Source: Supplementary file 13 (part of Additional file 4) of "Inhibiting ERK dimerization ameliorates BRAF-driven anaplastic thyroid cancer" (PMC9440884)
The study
The authors treat four human anaplastic thyroid carcinoma cell lines, two BRAF-mutant (8505c, OCUT2) and two RAS-mutant (CAL62, HTH83), with DEL-22379, described as an ERK dimerization inhibitor, or with the MEK inhibitor U0126, and test signalling, growth, adhesion, invasion and migration.

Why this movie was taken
It is one of 16 time-lapse scratch-wound movies, one per cell line and condition (DMSO vehicle, DEL-22379 at 1 or 2.5 µM, U0126 at 10 µM). The file has no individual label; from file order it is probably 8505c with U0126, but cell line and treatment are not certain. A confluent monolayer was treated with mitomycin C for 2 h to halt proliferation, scratched, washed, and filmed in medium with 10% serum. Single panel, greyscale transmitted light, no fluorescent marker. 49 frames; recordings lasted 20–24 h, but the frame interval and scale are not given.

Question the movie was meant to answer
Do the cells move into the cell-free gap under this condition, and how much of it do they cover over the recording?

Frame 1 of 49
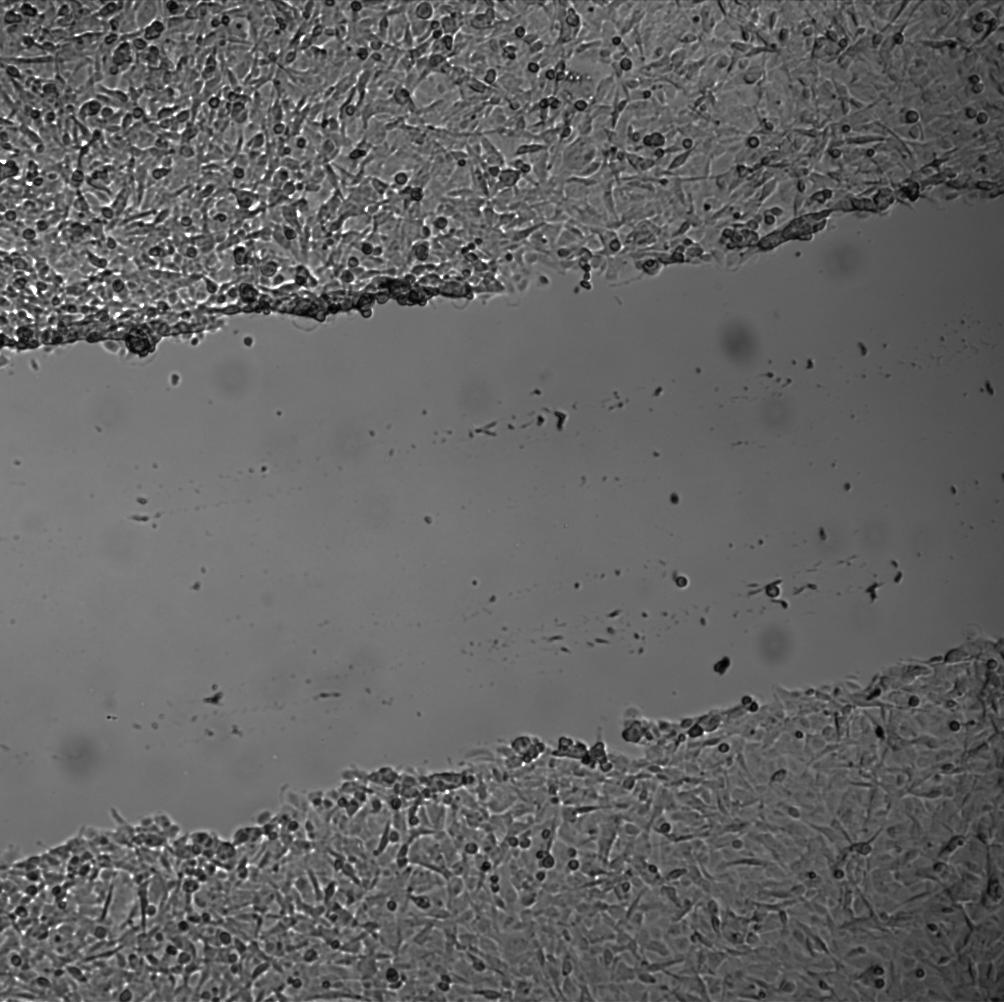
Two facing sheets of anaplastic thyroid carcinoma cells border a fresh scratch. The tumour cells, largely dedifferentiated, are mostly elongated and spindle-shaped, packed and overlapping without the neat cobblestone of a normal thyroid epithelium. Losing neighbours on one side normally frees border cells to polarise: Rac and Arp2/3-driven actin pushes out lamellipodia, integrins grip the substrate, and myosin pulls the cell body forward. In other cells, ERK signalling feeds this by promoting adhesion turnover and protrusion, and in thyroid cancers mutant BRAF or RAS keeps the pathway active. The experiment asks whether blocking it (probably with the MEK inhibitor U0126 here, though the treatment is not certain) slows gap entry. Mitomycin C should have stopped division, so cover gained should come mainly from migration and spreading.

At this moment the cells have barely begun to respond. The gap is essentially empty apart from scraped fragments and a few isolated rounded cells. Much of both margins is a thick, dark ridge of cells rolled up and clumped by the scratch, which must unfold or be bypassed. Only a few thin, pale protrusions lie beyond the upper ridge, possibly first lamellae. Many rounded cells dot the sheets; they could be loosely attached, dying or arrested in mitosis, which one frame cannot separate.

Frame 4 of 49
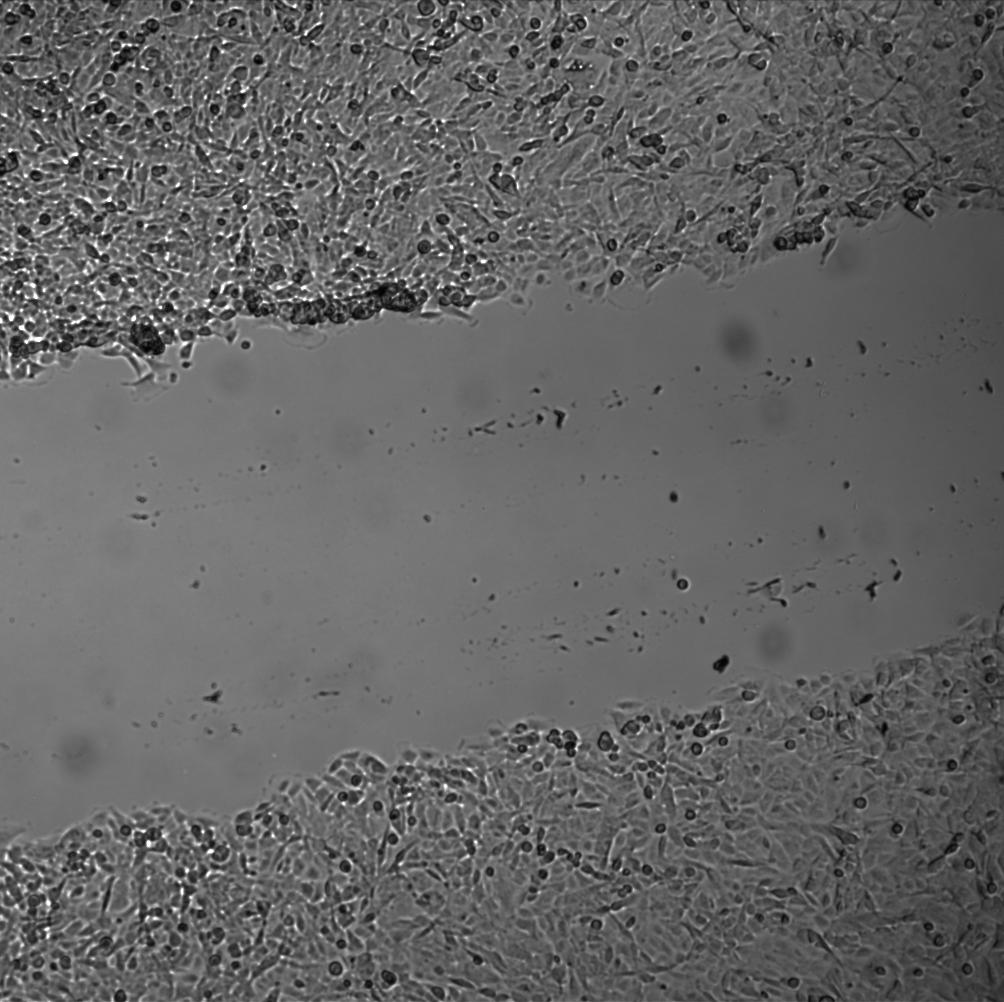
Border cells have polarised and begun crawling into the gap. Beneath the most compact clump on the upper margin, a thin fan-shaped lamella appears first. The cell bodies then draw out behind it into stretched, tapering shapes still joined to the sheet, the order expected if actin-driven protrusion and new adhesions come before myosin traction. Farther along, a broad lamella has spread from under the thick ridge but hardly advances after emerging, perhaps because its cell is still anchored to the clump.

The two margins are handling the scratch damage differently. The lower ridge and the far end of the upper one have loosened into separate rounded cells and flattened, spreading ones, while the thick upper ridge persists and is being bypassed from below. The early gain in cover is therefore small and partly re-spreading of displaced cells. If U0126 is present, it has not prevented protrusion from starting; Rac activated through PI3K or integrins could probably sustain it.

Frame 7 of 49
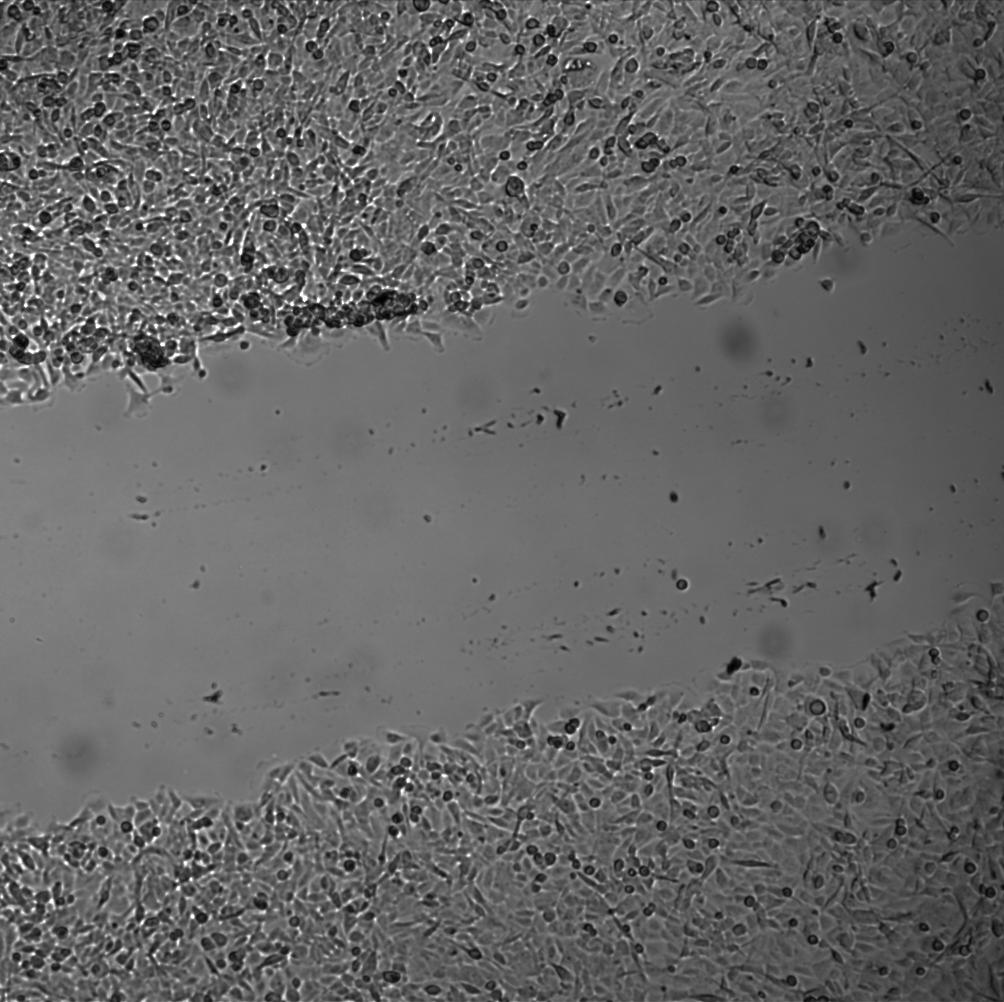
Both sheets are now advancing collectively, with most border cells moving forward while still attached to neighbours. The lower front has advanced as a fairly even sheet. Many of its rounded cells have flattened or been absorbed, so spreading and migration both add cover, and the front has just reached a dark scraped clump.

The upper front is more uneven. The leader below the compact clump has moved farther, its broad front trailing a thin, stretched rear, as if protrusion outpaces release of its rear adhesions. New pointed cells emerge beneath the thick ridge, which is shortening from one end as its cells loosen, while its broad lamella still stalls. Near the far end, one tapered cell has left the margin and sits alone ahead of it, suggesting weak cell–cell adhesion, common in anaplastic carcinoma.

Behind the ridge, sheet cells have rearranged into a ring, possibly through local tension. The gap remains mostly open. Any MEK inhibition has not blocked migration; without the vehicle control, slowing cannot be judged.

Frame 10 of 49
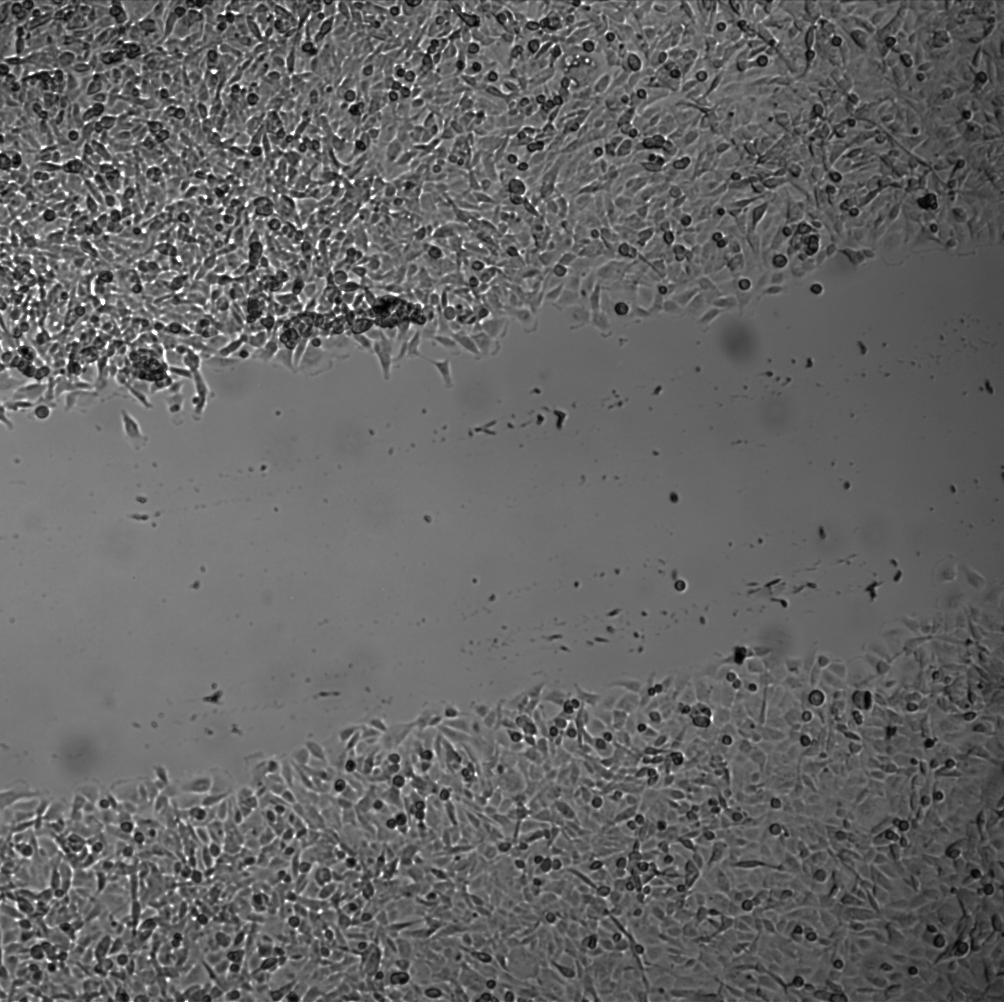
Leader cells are now breaking free of the sheet. The one below the compact clump has released its stretched rear and become a compact spindle, alone in the gap. Its front kept advancing while the tail thinned, and the body then shortened as the tail let go, as expected if actomyosin contraction finally overcame rear adhesions. Behind it, others file out in a short strand. Pointed cells under the thick ridge have extended farther, while the broad lamella still gains little.

The lower front advances more cohesively, filling its hollows, although two thin, flattened cells have moved ahead at one end. The scraped clump there has shifted forward with the margin, so border cells probably push or pull it.

Some leaders are unstable: one upper-margin cell has rounded up, and the tapered loner near the far end has itself drawn in its tail and become a small round cell at nearly the same place. Retraction, weakened adhesion or residual mitosis could explain this. The ring behind the ridge has dissolved, so it was transient crowding rather than a sustained tension structure.

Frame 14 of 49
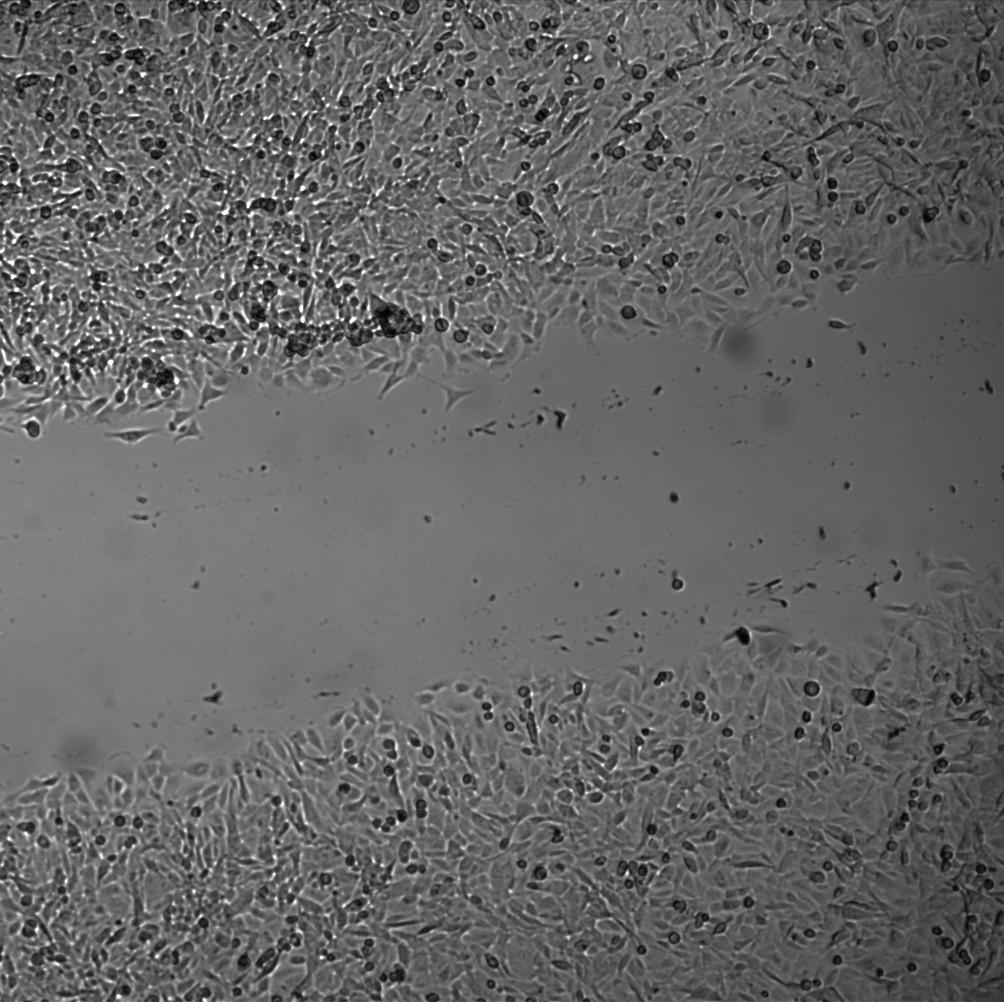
Cells that have left the sheet now cycle between contracting and re-spreading, and they lose the inward direction their neighbours impose. The strand beside the compact clump extends two dark-tipped cells, which detach and draw together into a rounded pair before a fan-shaped lamella spreads again. The loner ahead of them advances a little further, compacts, then flattens out lengthwise along the margin, gaining almost no net ground. With no sheet behind it, its polarity is probably set by whichever protrusion wins.

Rounding has at least two outcomes. The loner at the far end of the upper margin re-extends into a spindle, so its rounding was reversible contraction rather than death. The upper-border cell that had rounded by frame 10 instead becomes two touching, equal round bodies at frame 12, as expected if it divides despite mitomycin C. The pair then overlaps into one dark, irregular shape, so two surviving daughters cannot be confirmed.

Attached cells make steadier progress. Cell bodies now fill the broad lamella under the ridge and its edge has advanced, so its stall was a delay. A pointed cell beside it trails a long, thin tail. The lower front keeps advancing together, with the scraped clump still carried forward at its edge.

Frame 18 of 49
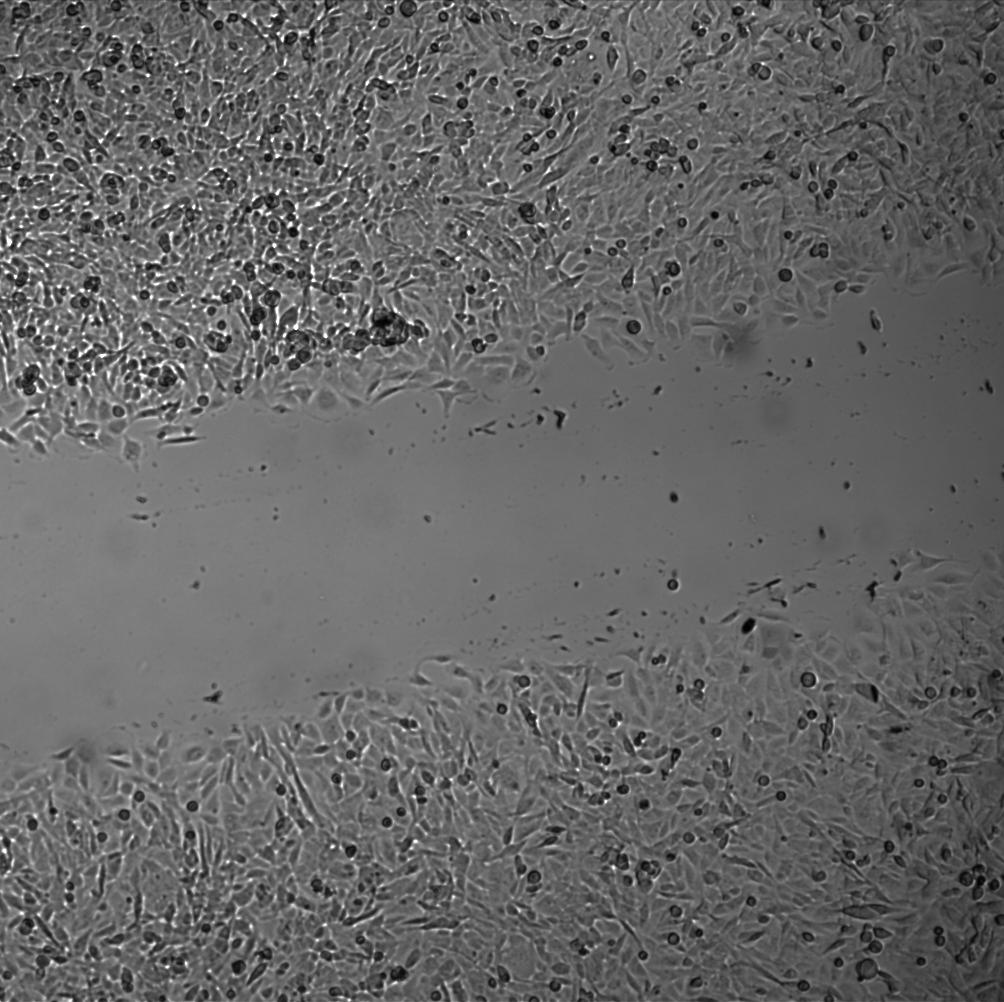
The attached sheets keep gaining ground, and slower cells are catching up with the early leaders. Below the thick ridge, neighbours have spread up to the pointed leader, whose long tail has shortened while its front has moved little. The front thus probably advances as followers fill in behind leaders that pause. Rather than simply being bypassed, the ridge is now breaking into smaller clusters, probably returning cells to the sheet. Behind the lower front, long parallel cells point toward the gap, suggesting that polarity extends several rows back.

Detached cells keep changing shape and heading. The loner contracts from its spindle form, shifts inward and re-extends, while the fan-shaped cell beside it flattens along the margin. At the upper margin's far end, the isolated cell drifts along the border and turns toward the gap.

At the upper border near the loner, the dark body left by the probable division re-flattens into the margin, so the cell or its daughters recover adhesion within a few frames. Most of the gap remains open.

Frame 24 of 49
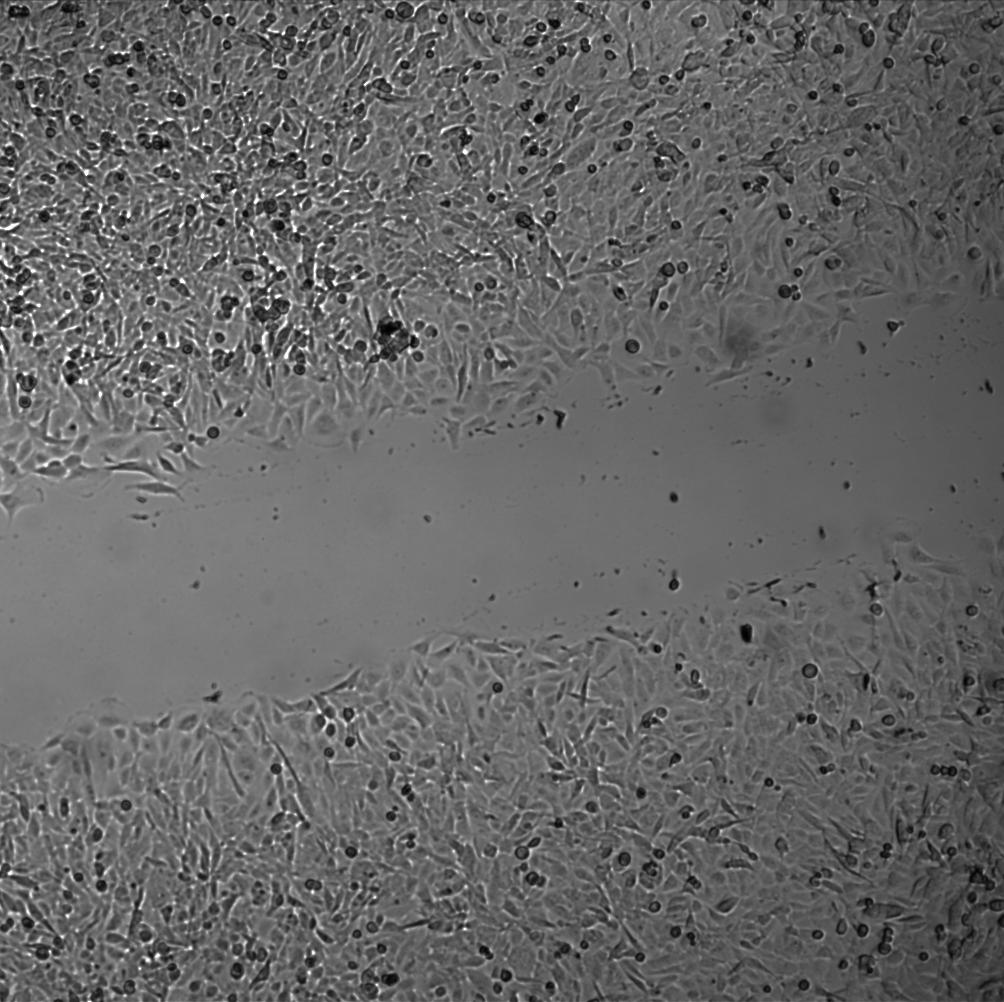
Both sheets keep moving collectively, and by mid-recording the gap has narrowed by roughly a fifth near its middle since the last note. Beneath the thick ridge, a broadening apron of thin, flattened cells shows that followers are spreading as leaders advance. The compact clump that stood above the first leaders has loosened into a ring of small cells and is merging with the sheet. The thick ridge has shrunk to one dense knot at its end, which advances much less than the front, so its cells probably grip each other more strongly than the substrate.

The sheet is catching up with the detached loner, which moved inward, compacted, then stretched along the margin again. A new leader, spread over several long protrusions, has entered the gap beside them. On the lower margin, several border cells now lie along the edge, yet the front still advances, probably pushed by the followers behind.

The dark scraped clump there, carried forward earlier, now stays put as cells pass it, so the grip of the border cells on it was temporary. One round upper-border cell moves with the margin without re-flattening, so rounding is not always quickly reversed.

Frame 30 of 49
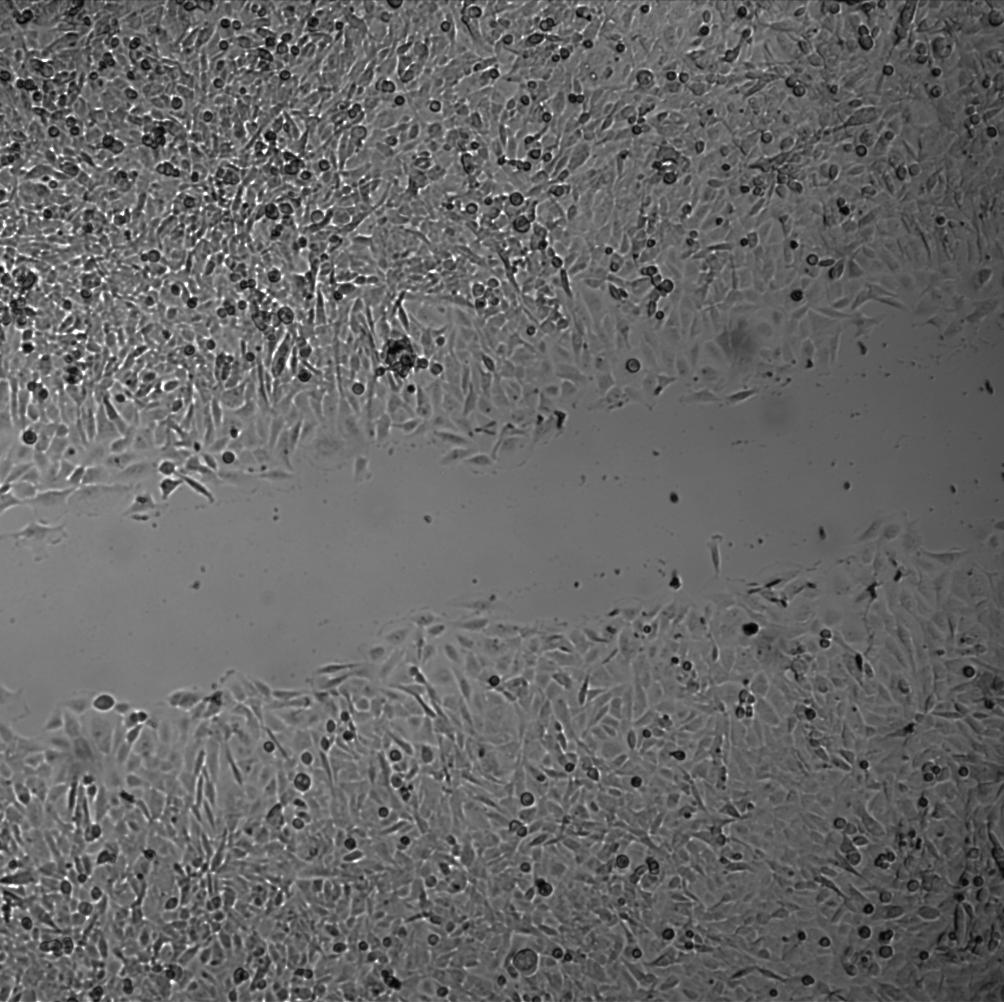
The pull toward the gap now seems to reach deeper into the upper sheet. Where the thick ridge has thinned, cells several rows back lie long and parallel, pointing at the gap, perhaps because tension passes from the front through cell–cell contacts. The dense knot left by the ridge now shifts farther toward the gap as its neighbours advance, so it is probably carried by the moving sheet while staying bound within itself.

Both fronts progress steadily, narrowing the middle of the gap by roughly another fifth to a quarter, with no obvious stall.

Division accompanies this advance. A lower-border cell rounds at frame 28 and by frame 29 is two equal, touching bodies, probably having escaped the mitomycin C block. A neighbour on that border has just rounded into a larger smooth sphere, which could be entering mitosis or contracting.

Leaders remain loosely attached. The multi-protrusion leader moves ahead, then spreads along the margin separated from the sheet; the loner compacts again; and a thin spindle crawls from the lower margin straight into the gap. The persistent round upper-border cell still travels with the margin, perhaps riding on the sheet. Any MEK inhibition remains compatible with sustained collective migration.

